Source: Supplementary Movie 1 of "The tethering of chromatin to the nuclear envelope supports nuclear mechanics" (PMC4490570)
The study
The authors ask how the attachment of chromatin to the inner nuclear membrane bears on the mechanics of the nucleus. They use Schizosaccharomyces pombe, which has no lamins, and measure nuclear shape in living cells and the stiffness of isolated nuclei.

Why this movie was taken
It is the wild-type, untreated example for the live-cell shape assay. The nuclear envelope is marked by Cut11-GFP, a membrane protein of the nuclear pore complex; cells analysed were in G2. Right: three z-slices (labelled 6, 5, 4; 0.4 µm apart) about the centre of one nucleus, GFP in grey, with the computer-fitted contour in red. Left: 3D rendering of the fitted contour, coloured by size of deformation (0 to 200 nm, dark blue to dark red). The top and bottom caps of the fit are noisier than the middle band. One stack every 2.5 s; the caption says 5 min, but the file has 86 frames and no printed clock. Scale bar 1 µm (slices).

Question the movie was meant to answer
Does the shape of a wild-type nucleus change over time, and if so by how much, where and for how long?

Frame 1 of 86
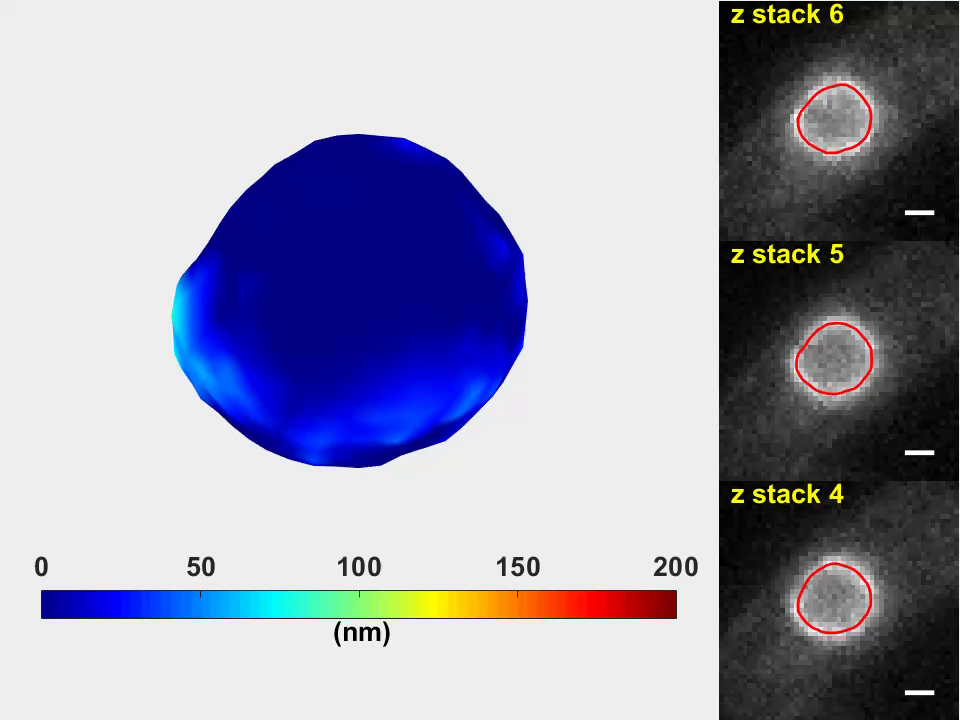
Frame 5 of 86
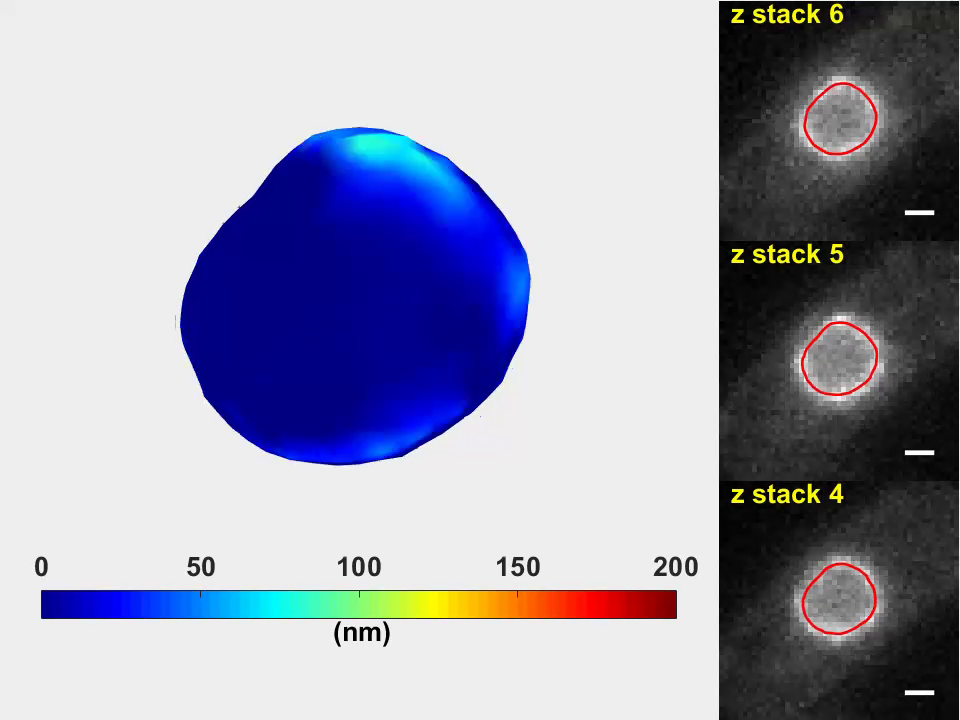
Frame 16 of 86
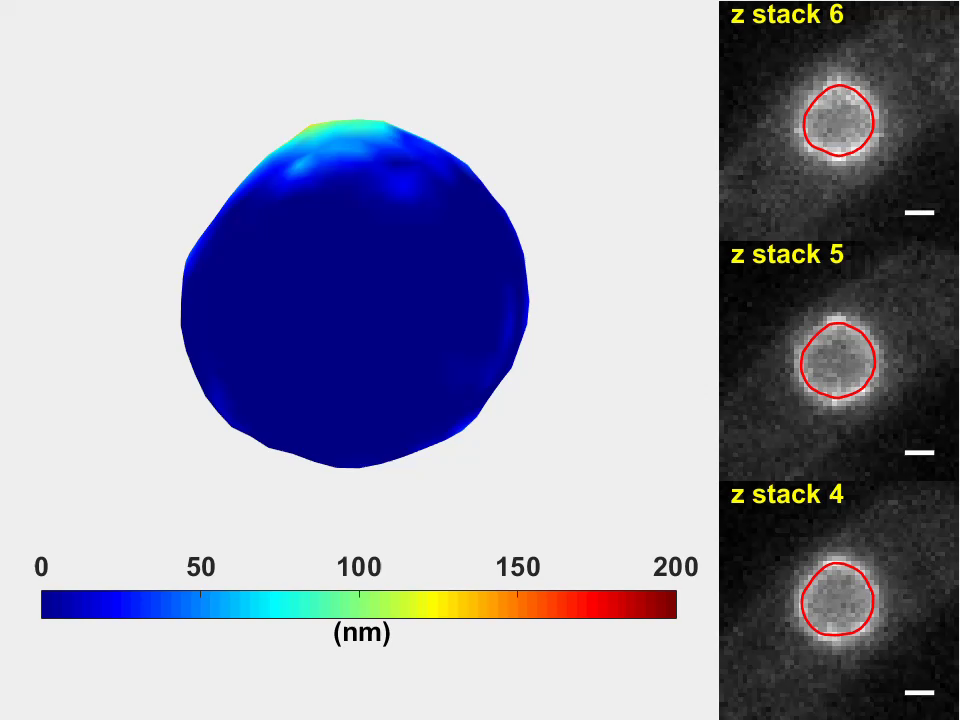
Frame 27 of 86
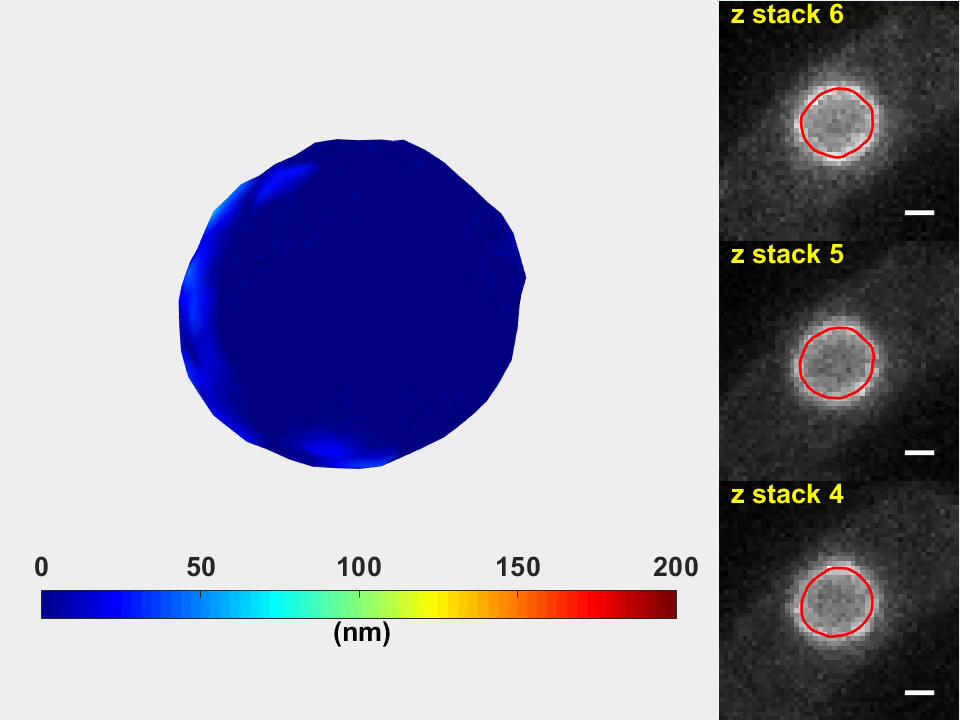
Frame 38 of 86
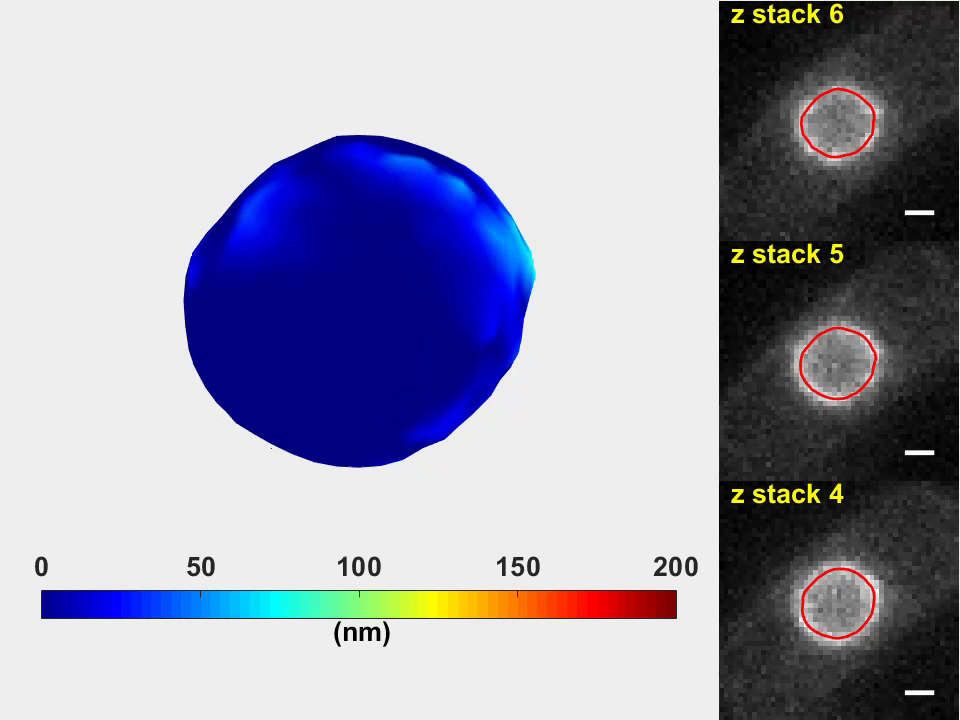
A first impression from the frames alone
Large, fully reversible local bulge in an otherwise quiet wild-type nucleus. Seen: one flank rises to about 140 nm, crests near 180 nm at about frame 13, and is near zero by about frame 20, while the opposite surface reads zero. All three slice contours taper toward this flank, so it is the best supported shape change in the movie. Inference: a transient point-like load on an envelope that recovers without a dent, most plausibly a microtubule bundle, although chromatin pushing from inside is possible. Its size and duration stand apart from the mostly 40–80 nm background.

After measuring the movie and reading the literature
Published nuclear bulge, real but smaller than coloured
One yeast nucleus bulges on one side for about 40 seconds and recovers; the change is real, but it is the event the authors show in Figure 1a, in a class of bulges they tied to microtubules with drug experiments.

The cause of this bulge cannot be tested in the movie: nothing marks microtubules, and no drug-treated or fixed-cell movie is available. What can be tested is the shape change, and it is real in the one wild-type nucleus shown.

Between frames 8 and 18 the upper flank moves outward, crests at frame 13, and is back near baseline by frame 20. The colour map peaks at 180 nm. The contours rise in all three slices and reach 117 nm about their own centre, against frame noise of 12 nm and at most 67 nm elsewhere in the movie. The Cut11-GFP ring in the grey pixels moves out as well.

The first description needs three corrections. First, the opposite flank also moves out while the sides move in, so the nucleus becomes egg-shaped rather than being poked at one point. The display hides negative values. Second, the coloured height overstates the change of shape. About a fixed origin the rendered outline gives 177 nm; about its own centre, 127 nm. The remaining 50-60 nm is displacement of the nucleus from that origin. Third, the movie has a second colour event of about 165 nm near frame 82. Neither the slices nor displacement account for it, and I leave its cause open.

In the mutant movies, 5 of 5 have a bulge above 50 nm for six or more frames, but only 3 of 5 have one lasting nine or more, as here.

Force from microtubules remains the best explanation. The authors show that large events almost vanish in MBC-treated cells, and that MBC lowers fluctuations in all seven mutants. The bulge lies in the angular zone they describe. Some measurements do not fit neatly. The colour trace passes their criterion of 50 nm for more than 25 s, but the centred contour stays above 50 nm for only 22.5 s. The rise of 23-31 s and decay of 18 s are shorter than their means of about 61 and 31 s. A few drug-treated events also pass their cut-off. The assignment of this event is therefore an inference from population data.

The finding is not new. Figure 1a shows this nucleus and this bulge, its nine panels matching frames 1, 4, 7 and so on to 25. Figure 1b-g and Supplementary Figure 1c quantify the class, and the suggested microtubule-removal experiment is already there. A later review repeats the explanation. What is left is a narrow caution, from one event, about reading heights from the coloured rendering.

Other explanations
1. Fit artefact making the bulge: about 0.03. Raw ring and three slices agree; but no fixed-cell control.
2. Displacement inflating the colour height of this bulge: about 0.85 (1 of 2 colour events). Fixed-origin 177 against centred 127 nm. Against: low-pass filtering of the slice centroid did not reproduce it (correlation at most 0.63), and across all pixels above 50 nm the excess correlates with displacement only at 0.26. It does not explain the second event.
3. Thermal fluctuation: about 0.05. Some MBC-treated events pass the cut-off, but the one above 0.09 um lasted only about 12 s.
4. Chromatin pushing from inside: about 0.04. No chromatin marker; not testable here.
5. Actin force: about 0.03. Latrunculin A raised rather than lowered fluctuations.
6. Stage drift: rejected for shape, since centred contours keep the bulge.

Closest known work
PMC4490570 (source; opened): the same nucleus, event and explanation. Left over: the opposite-flank elongation and the displacement share of the coloured height, not stated in the passages I read.
PMC6829894 (review; opened): microtubule forces deform the fission yeast envelope, with elastic recovery when the force ceases; cites the source.
PMC8015250 (opened): restates from Tran et al. 2001 that the spindle pole body oscillates and the envelope deforms in a microtubule-dependent way; its own topic is microtubule-independent movement.
Tran et al. 2001: not opened.
PMC1993828: abstract opening only; nuclear shape under intranuclear spindle elongation.

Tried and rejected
Duplicate frames: none. First decoding returned nothing and was rerun. Image-frame kymograph rejected because of crop jumps. Nuclear translation of about 160 nm along the axis during the bulge not claimed: background appears to shift too, poorly constrained in that direction. GFP enrichment at the tip: 1.06-1.13 in frames 10-14 but still about 1.05 afterwards, weak. Filter reconstruction of the origin: at most 0.63. My earlier idea that motion also explains the late colour event: rejected by a check.

